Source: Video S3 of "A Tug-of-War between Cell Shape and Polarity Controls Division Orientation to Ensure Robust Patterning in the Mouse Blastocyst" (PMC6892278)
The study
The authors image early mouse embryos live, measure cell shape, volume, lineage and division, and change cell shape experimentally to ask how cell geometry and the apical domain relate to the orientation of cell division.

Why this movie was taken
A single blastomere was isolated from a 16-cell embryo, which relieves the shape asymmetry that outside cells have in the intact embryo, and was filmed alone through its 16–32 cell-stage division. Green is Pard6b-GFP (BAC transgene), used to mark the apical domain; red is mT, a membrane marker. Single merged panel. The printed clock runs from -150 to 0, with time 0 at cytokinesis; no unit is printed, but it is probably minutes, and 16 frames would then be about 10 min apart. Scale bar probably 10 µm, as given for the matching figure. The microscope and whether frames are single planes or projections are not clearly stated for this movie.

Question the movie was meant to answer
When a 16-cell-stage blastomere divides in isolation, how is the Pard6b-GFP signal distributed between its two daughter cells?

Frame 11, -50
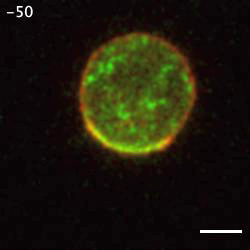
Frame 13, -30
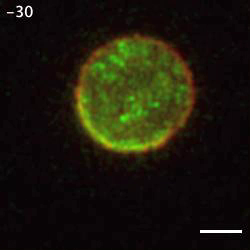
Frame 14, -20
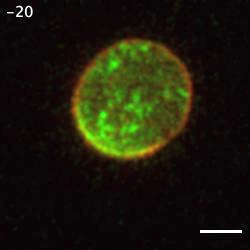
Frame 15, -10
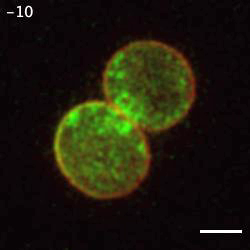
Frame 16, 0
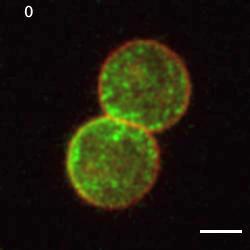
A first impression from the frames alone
The inherited Pard6b domain leaves the division pole and reaches the cleft within one frame interval. At -20 Pard6b caps the end of the elongating cell. At -10 it lines one flank of the daughter up to the cleft, and the far pole is mostly mT. At 0 it keeps that place relative to the cleft, so the move belongs to cytokinesis and then stops. Simple inheritance of a polar cap would leave it opposite the cleft. Inferred causes: furrow-directed cortical flow, dilution of the expanding polar cortex, the daughter rolling about the bridge, or an oblique cleavage brushing the edge of the cap. The position might bias where the daughter next builds its apical domain and contacts its sister.

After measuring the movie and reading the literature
Inherited polarity cap ends up beside the cleft
In one isolated mouse embryo cell, the Pard6b patch inherited by one daughter lies along one side next to its sister instead of at the far end; the shift happened between two images, and whether the cell turned or the patch moved over its surface is untested.

The test that would explain this movie, fast 3D imaging with surface landmarks, cannot be run on it, and the substitute I tried did not support my preferred mechanism. What follows separates the position, which is seen, from the cause, which is not.

An isolated 16-cell-stage blastomere carries a Pard6b-GFP cap and passes most of it to one daughter. In this one cell, the cap at -20 is centred about 10° from the end of the slightly elongated cell. At -10 and 0 it lies 91° and 100° from the direction of the sister, where a polar cap would lie at 180°. Five outline thresholds give 79-95° and 98-99°. The reader's observation stands, with one correction: the barest cortex is the opposite flank, and the far pole is the cap's fading edge.

The cap keeps its length, about 100 pixels, and is one-sided: green/red 1.3-1.4 on one flank, about 0.6 on the other. Ordinary furrow-directed flow should enrich both flanks. Dilution fails, since cap excess in the plane rises from 6,953 to 9,932. This favours an intact patch being turned, helped by oblique cleavage, which I put at about 50%.

Several measurements go against that. The cap drifts about 32° from -70 to -20, but interior texture turns only about 12° in total and inconsistently, so steady turning of the cell is not shown. Across the key step the interior match is -178°, though bright contact puncta confound it. The axis at -20 points close to the cap at all thresholds. The cap turns back about 23° by 0. In-plane signal halves through mitosis and partly returns, which tilt of the section could explain.

Among three other movies, none shows the jump. One comparable cell, the non-compressed 8-cell-stage control with Ezrin-GFP, shows an off-pole, one-sided cap: 96-104° from the contact at +10 to +40 min, easing to 117° by +60. Its cap hardly moved at division, so cleavage was simply oblique. The symmetric divisions are not tests.

The paper plots only the share between daughters. Figure 4A shows this cell at -40 and 0, its arrowhead beside the cleft, without comment in the passages read. The nearest paper, on isolated 8-cell blastomeres, found spindles 0-45° from the apical axis in 20 of 25, so off-centre inheritance is expected. Fly neuroblasts spread aPKC toward the furrow, but as dissipating patches. What remains new is a single-cell, single-interval shift of unknown cause. Interest is low to modest.

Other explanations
1. Out-of-plane tilt or a changed section, with no special event at cytokinesis: about 25%. For: in-plane cap excess halves by -20 and partly returns; no projection is stated for this movie. Against: far pole and opposite flank are dim in both later frames.

2. Cortical flow of the domain toward the furrow, including a one-sided or chiral flow: about 13%. For: known for aPKC in fly neuroblasts; the interior does not follow the cap before division or at the step; green is high at the contact. Against: ordinary furrow flow should feed both sides, and the opposite flank is the dimmest; the patch keeps its length.

3. Loss at the pole and new recruitment at the flank: about 9%. For: excess rises after division. Against: coherent shape; red appears to move too.

4. Dilution of the polar cortex: about 3%. Against: p95 rises from 135 to 163.

Display artefacts do not account for it: few green pixels above 250 (at most 23 in frames 14-16), steady total green, angles measured relative to the sister.

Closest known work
Nearest: PMC5300053 (opened by keyword). Isolated mouse 1/8 cells; spindle within 0-45° of the apical axis in 80% (20 of 25), so oblique division is common; polar daughter then envelops its sister (14 of 16). Same: an asymmetrically inherited apical domain in isolated blastomeres. Differs: one stage earlier, Ezrin, segregation scored after one hour. Left as new: only the cap's cleft-side position and apparent shift at the 16-32 division, in 1 cell.

PMC6524966 (opened): fly neuroblast aPKC cap breaks into patches that spread to the furrow after anaphase onset and dissipate; here the cap stays whole and one-sided.

PMC7394549 (opened): chiral cortical flows and spindle skew in C. elegans divisions; another organism, no Par cap shift.

PMC5376319 (opened): asymmetric division and engulfing in isolated 1/8 blastomeres; no cap angle in the passages read.

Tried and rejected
First segmentation took in the halo; replaced by a check and checked at five thresholds. Automated splitting of mmc5 failed at 0, +50, +60 and was redone. A gained mmc5 view saturated. My earlier argument that the cell was steadily turning before division is withdrawn: interior texture does not turn with the cap. Interior matching is a weak test after division because contact puncta dominate. The sister was checked for a half-cap: green/red is 0.88-0.89 near the cleft on both sides at -10; at 0 it is higher on one side at 40-60° (0.89 and 0.82), so small sharing is not excluded. Searches (titles and abstracts only) found no report of this cap shift.

